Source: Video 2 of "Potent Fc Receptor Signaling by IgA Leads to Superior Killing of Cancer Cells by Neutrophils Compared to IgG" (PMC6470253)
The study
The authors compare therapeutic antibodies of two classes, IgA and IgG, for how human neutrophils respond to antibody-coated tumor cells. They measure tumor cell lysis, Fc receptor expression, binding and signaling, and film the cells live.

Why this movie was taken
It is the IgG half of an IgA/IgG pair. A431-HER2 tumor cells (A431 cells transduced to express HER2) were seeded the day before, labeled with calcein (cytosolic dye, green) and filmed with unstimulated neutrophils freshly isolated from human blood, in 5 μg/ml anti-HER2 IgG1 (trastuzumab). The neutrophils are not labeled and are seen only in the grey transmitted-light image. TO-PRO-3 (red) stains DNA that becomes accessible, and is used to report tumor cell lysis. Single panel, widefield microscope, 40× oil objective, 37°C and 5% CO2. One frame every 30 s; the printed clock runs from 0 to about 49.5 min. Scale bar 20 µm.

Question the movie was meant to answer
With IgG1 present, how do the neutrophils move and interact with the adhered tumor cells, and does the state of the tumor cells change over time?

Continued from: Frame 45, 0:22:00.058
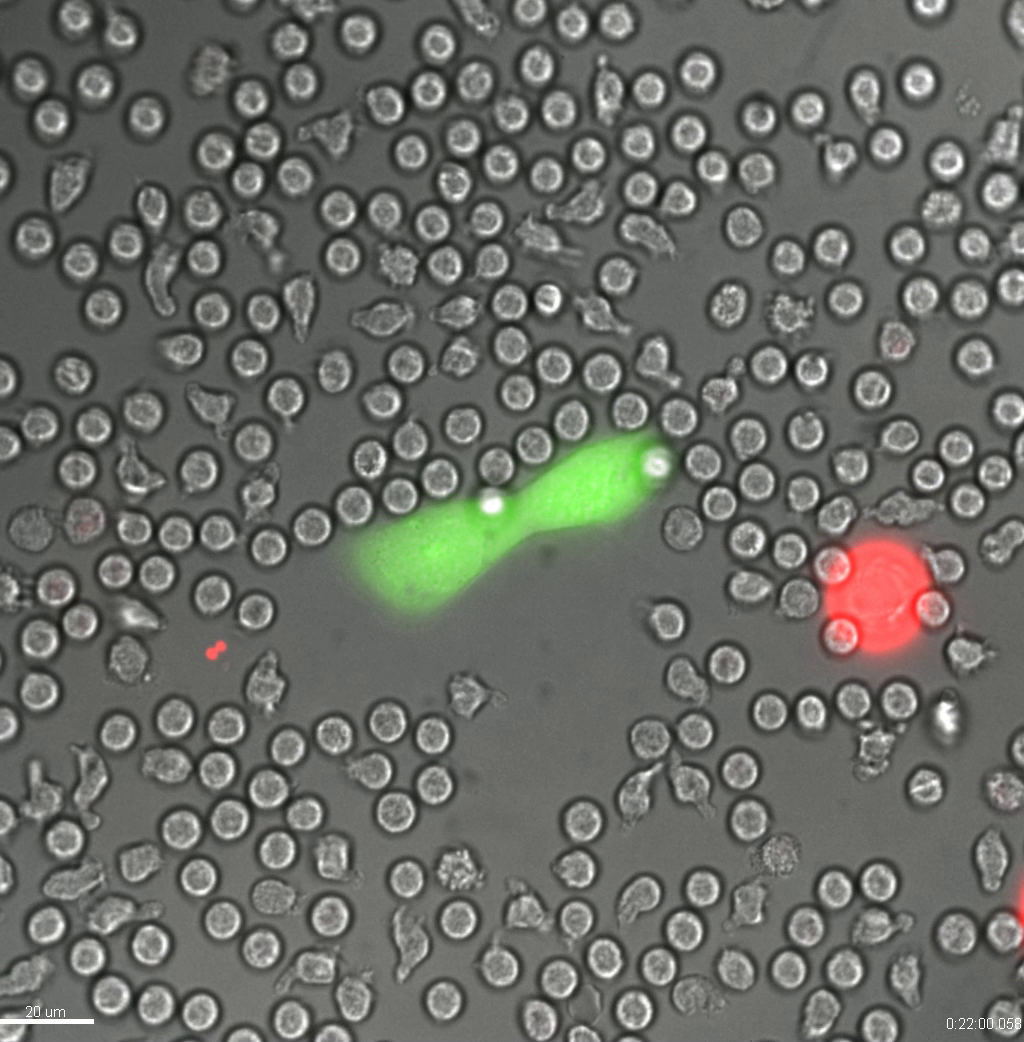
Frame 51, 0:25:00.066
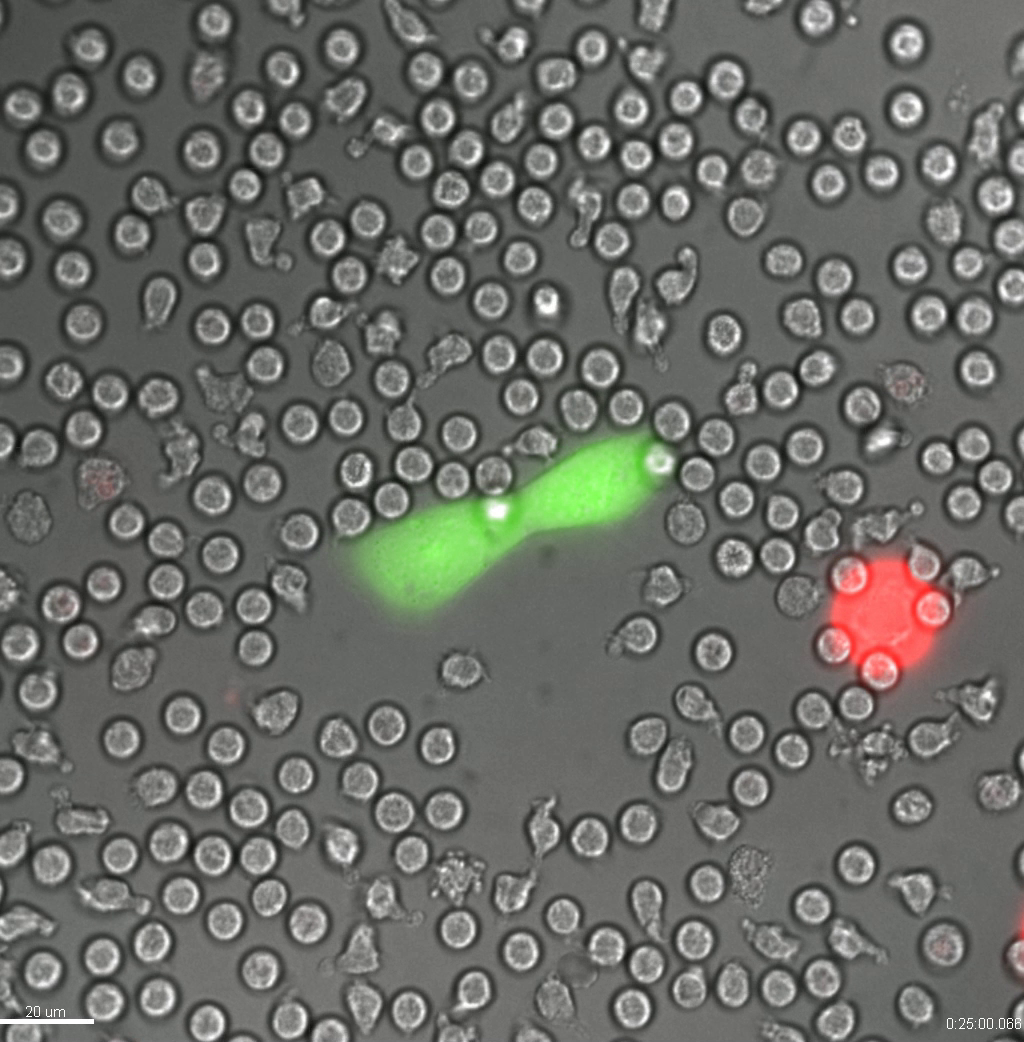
The dead tumor cell gains neutrophils faster than it loses them: the round cells gripping its rim increase from three to five. One reaches the lower rim by 22:30, where chance collision is as likely as directed capture. The other, settled on the upper outer rim by about 24:00, is the formerly wedge-shaped neutrophil that had rounded up beside it. A motile cell has thus become a compact, adherent one, perhaps held through Fcγ receptors or death-signal receptors. Other polarized cells stay briefly: one extends onto the top of the rim from about 23:30, its tail pointing away, and is off again by 25:00, while another crawls in from the outer side and now lies against the rim. None visibly engulfs the body.

Just below, a neutrophil throws out clusters of large rounded blebs but excludes TO-PRO-3, so its plasma membrane probably still holds; strong contractile activation or early apoptosis could drive this.

The living pair still retains calcein and excludes TO-PRO-3, with its tip and waist neutrophils compact. Faint TO-PRO-3 specks now appear in several more neutrophils, including round ones. Debris uptake could explain this, but some may be losing membrane integrity.

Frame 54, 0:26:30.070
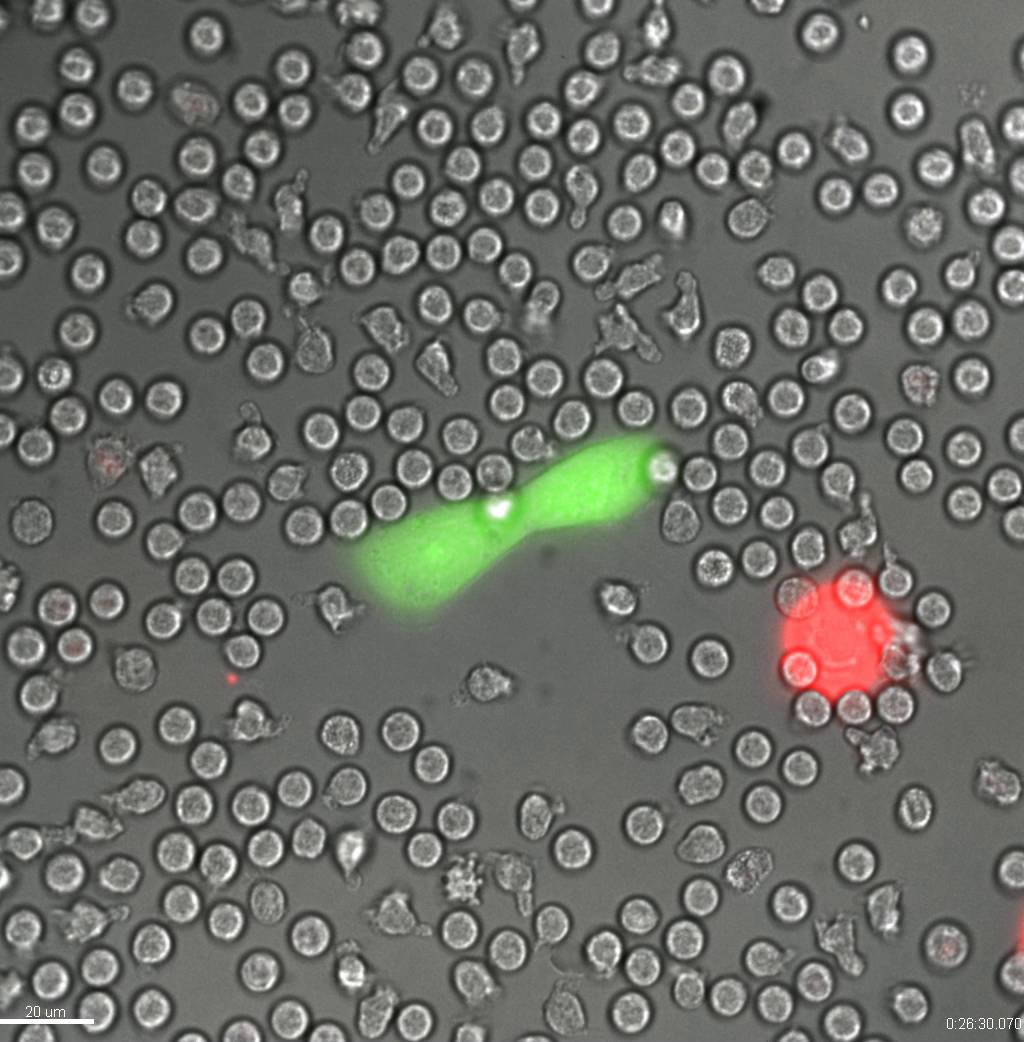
The dead tumor cell moves about 11 µm, mostly toward the living pair and away from the motile neutrophils on its outer side. It shifts about 2 µm by 25:30 and 5 µm in the next 30 s, when a polarized cell is first seen overlapping that rim with an arm pointing up and a second presses in. It moves another 4 µm by 26:30, when an irregular, ruffled patch of cells covers the rim with TO-PRO-3 signal showing among them. Nearby round cells move less than 1.5 µm, so actin-driven pushing or tugging probably contributes, but movement and contact begin too close together to order, and rolling of a loose body remains possible. Tearing or uptake of stained material is also possible but not resolved.

The displacement tests the round cells' grip. The lower inner one travels with the body, but the outer one stays behind and detaches, and others shift position on the rim, so adhesion is unequal.

The heavily blebbed neutrophil just below draws its blebs into a compact, ruffled body, which argues for reversible activation rather than apoptosis.

The living pair retains calcein and excludes TO-PRO-3, and its tip and waist neutrophils stay compact.

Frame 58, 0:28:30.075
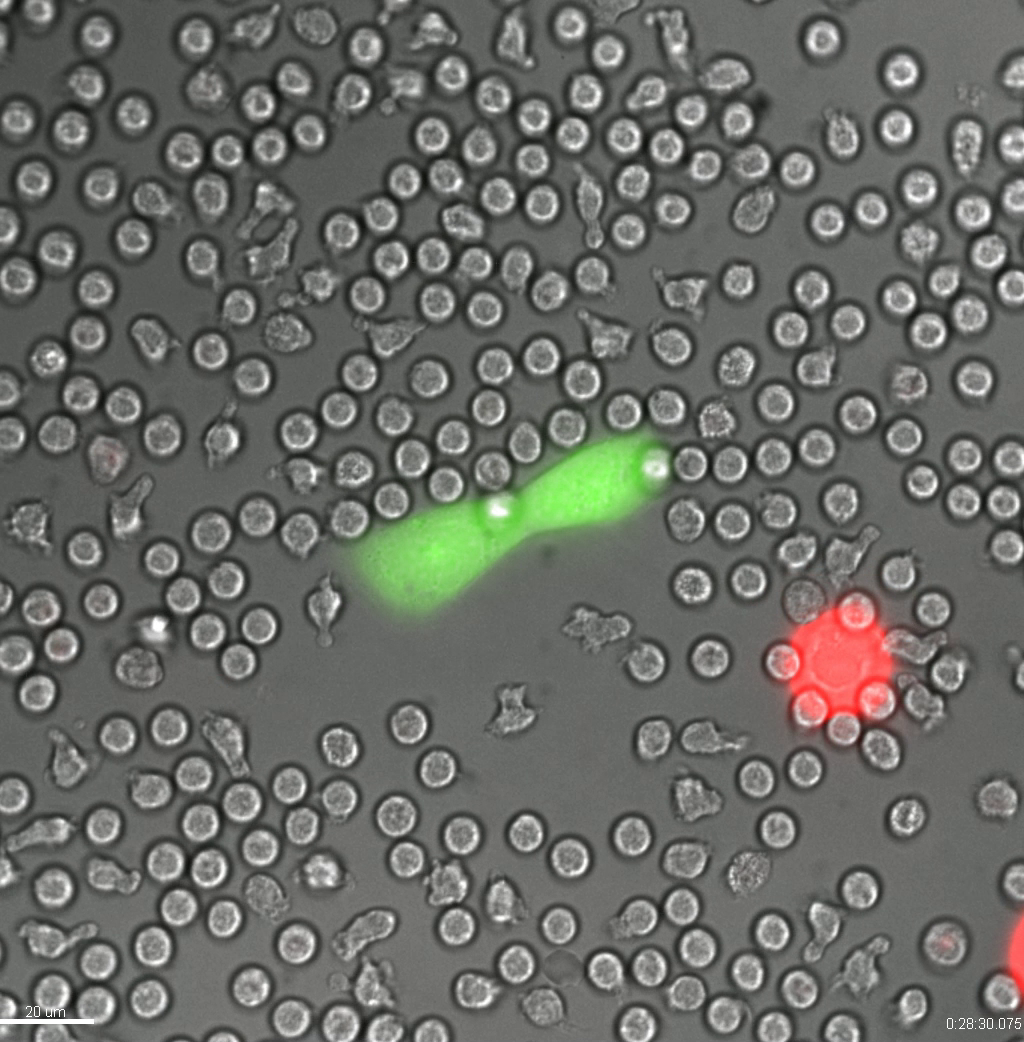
The neutrophils working on the outer side of the dead tumor cell let go without visibly taking any of it. By 27:00 the ruffled patch has separated into individual polarized cells. One narrows onto the rim, its tail trailing away from the body, and at 28:30 stretches against it; another withdraws just outside. Neither visibly carries TO-PRO-3-positive material and the rim looks whole, so the signal I saw among them was probably overlap rather than tearing or uptake.

The dead cell moves only about 2 µm until 28:00, then shifts about 3 µm away from its upper contacts. One upper round neutrophil travels with it, but the granular one beside it is left behind, so round cells differ in grip. New contacts below arise partly because the body moves onto them, and need no chemotaxis.

The living pair retains calcein and excludes TO-PRO-3. Its tip and waist neutrophils remain compact, so sustained contact in IgG1 still produces no visible lysis.

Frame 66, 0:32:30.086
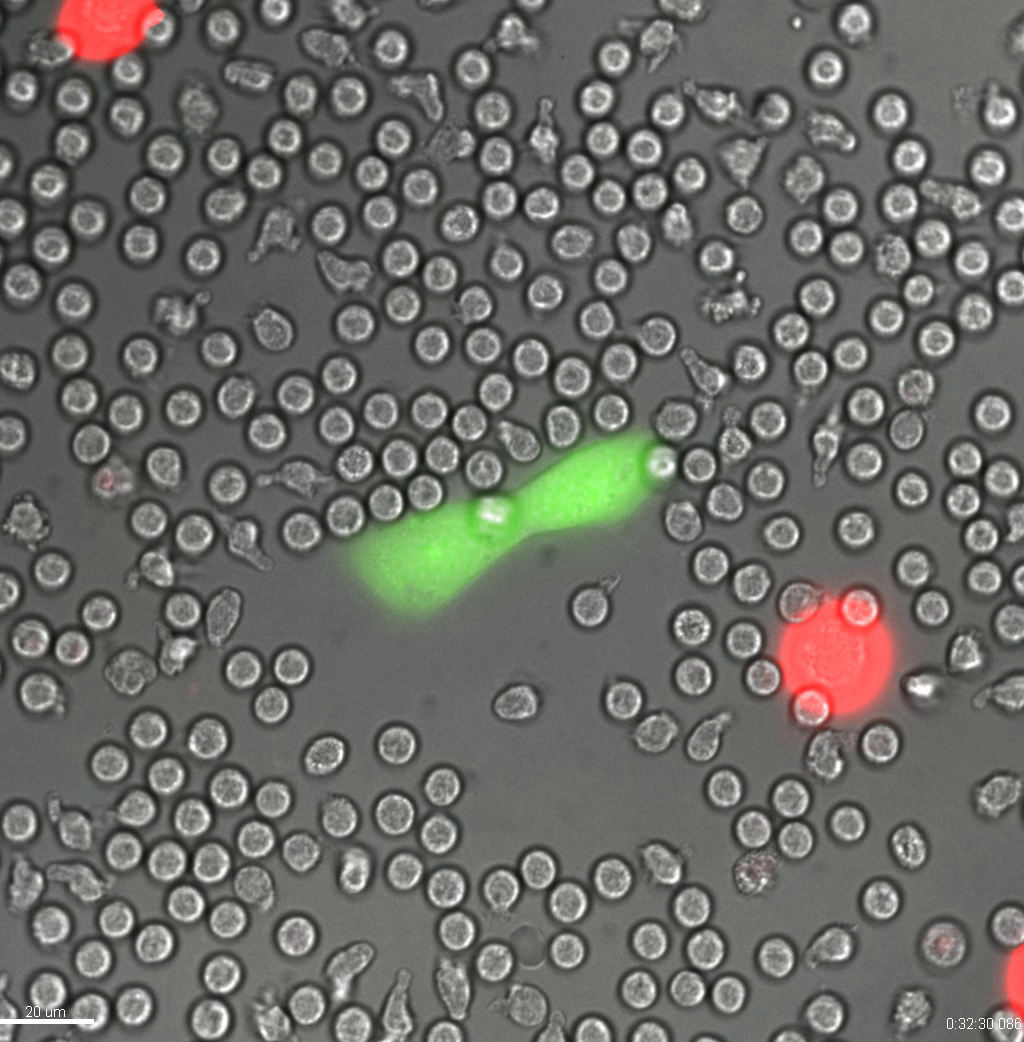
The neutrophils' grip on the dead tumor cell weakens further: several cells hold its lower rim at 30:00, but by 32:30 only one does, with another still near the top and the granular neighbor overlapping the rim. The body barely moves meanwhile, so these losses are unlikely to come from it rolling away. Its stained profile has widened from about 23 µm at 13:00 to 27 µm, probably by swelling or flattening of a cell whose membrane has failed.

A second tumor-sized dead body enters already stained, so still no killing has been seen. From 31:00 it carries a pointed, TO-PRO-3-positive projection, visible before the nearest round neutrophil overlaps it, so this is probably a feature of the dead cell itself.

Away from any target, a round neutrophil ruffles by 30:00, becomes spiky within a minute and by 32:00 carries rounded blebs, without TO-PRO-3. Spontaneous or glass-induced activation could drive this; apoptosis is less likely because a similarly blebbed cell recovered earlier.

The living pair keeps its calcein and excludes TO-PRO-3. Its tip neutrophil stays round, while the waist one becomes slightly irregular without spreading.

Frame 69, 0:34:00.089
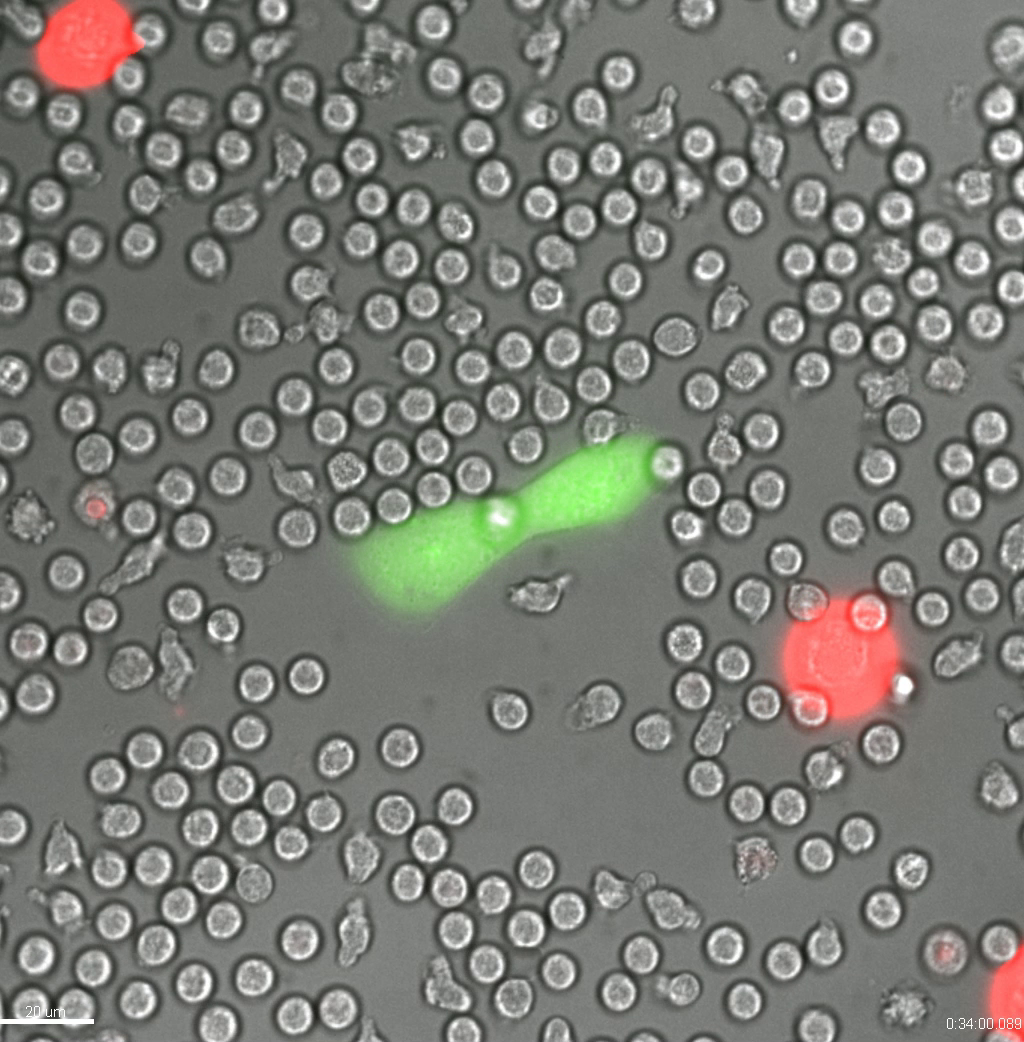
A motile neutrophil now patrols the IgG1-coated target itself. The cell near the occupied tip elongates against the upper margin by 33:00, then crawls along it toward the waist, covering about 15 µm in 90 s with a ragged trailing edge at 34:00. That speed suits actin-driven crawling. It lies close against the tumor edge, yet keeps moving, so any Fcγ receptor engagement has not arrested or spread it. The tip and waist neutrophils stay compact, and the living pair retains calcein and excludes TO-PRO-3.

At the dead tumor cell, a polarized neutrophil reaches the outer rim and contracts into a compact, round body by 34:00; the upper and lower contacts persist without engulfment.

Away from both, a heavily blebbed neutrophil draws in its blebs and becomes smoothly elongated. This makes reversible activation likelier than the early apoptosis I considered for such blebbing. The TO-PRO-3 in one distant neutrophil sharpens into a round spot, possibly ingested debris or its own condensed nucleus.

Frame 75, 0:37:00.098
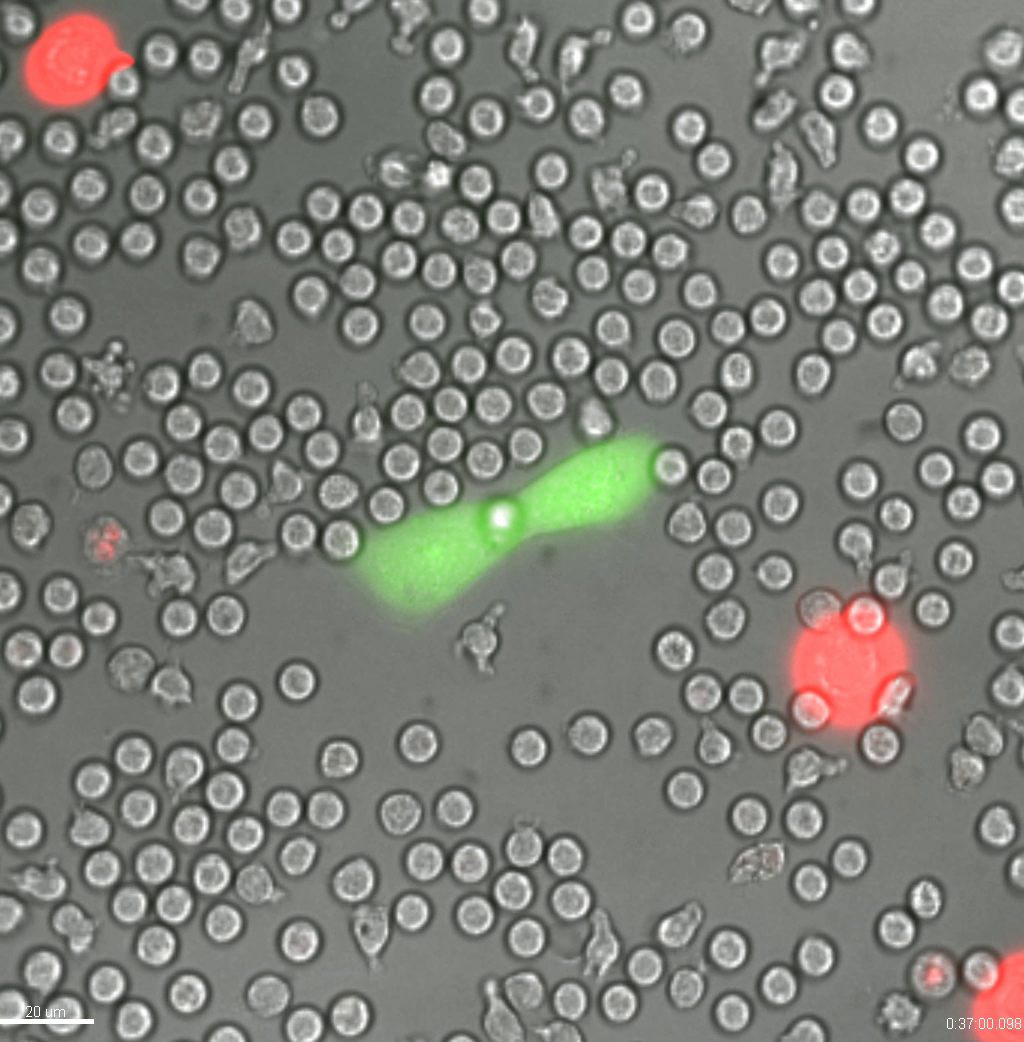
The IgG1-coated target can stall a patrolling neutrophil without drawing it into attack. The crawler on the upper margin advances about 7 µm more by 35:30, becomes compact and highly refractile by 36:00, then protrudes again into a wedge by 37:00, having turned several micrometers back toward the tip. Fcγ receptor or integrin adhesion could hold it, but it does not spread over the target. Another neutrophil just below the pair crawls about 15 µm away, its tail pointing back toward the tumor, which again argues against strong local attraction. The pair keeps its calcein and excludes TO-PRO-3.

Near the tip, an elongated neutrophil becomes compact and round between 36:30 and 37:00. Round shape can therefore be a pause in motility, so some round cells I called resting may be recently active.

At the dead tumor cell, outer-rim contact alternates between compact and elongated forms without visible engulfment; the upper and lower contacts persist.

The distant neutrophil's TO-PRO-3 spot now appears as several lobes. That weakens the condensed-nucleus reading and suggests either its segmented nucleus, stained through a leaky membrane, or several pieces of debris.

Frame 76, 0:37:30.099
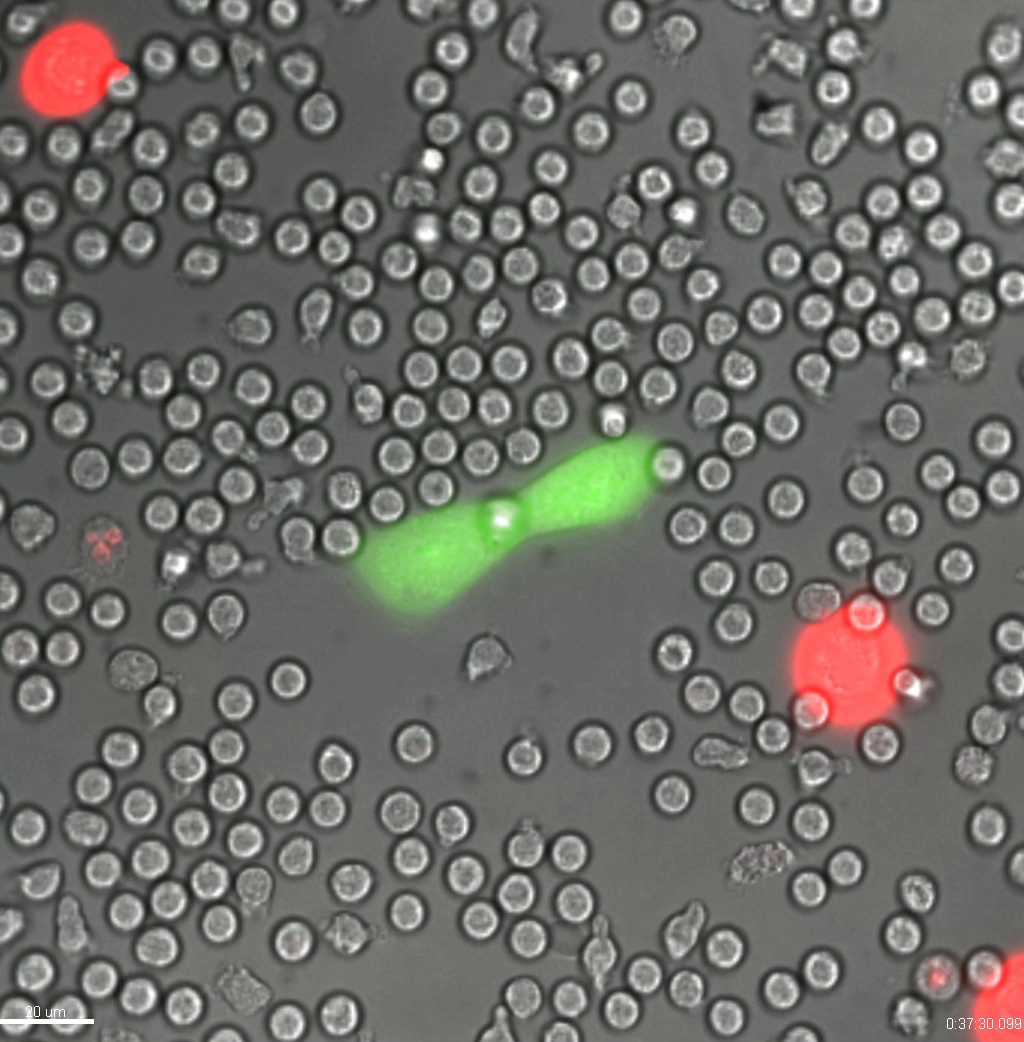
Motile neutrophils are cycling quickly between protrusion and contraction, and they do so with or without a target. The stalled crawler on the pair's upper margin, a wedge at 37:00, is compact and highly refractile again 30 s later, a few micrometers nearer the occupied tip. At the dead tumor cell, the elongated outer-rim neutrophil bunches up and slides mostly off the rim. Several neutrophils touching neither target also become compact and bright, including an irregular one beside the distant TO-PRO-3-positive cell. Actomyosin contraction probably rounds them and lifts the thickened body, so the crawler's stalling need not reflect an Fcγ receptor response to IgG1. The neutrophil below the pair draws in its tail and broadens, still moving away.

The distant neutrophil's TO-PRO-3 resolves into about three clustered lobes within a flat, low-contrast body that barely moves. This favors its own segmented nucleus, stained through a failed membrane, over debris.

The pair retains calcein and excludes TO-PRO-3; its tip and waist neutrophils stay put, with no visible lysis.

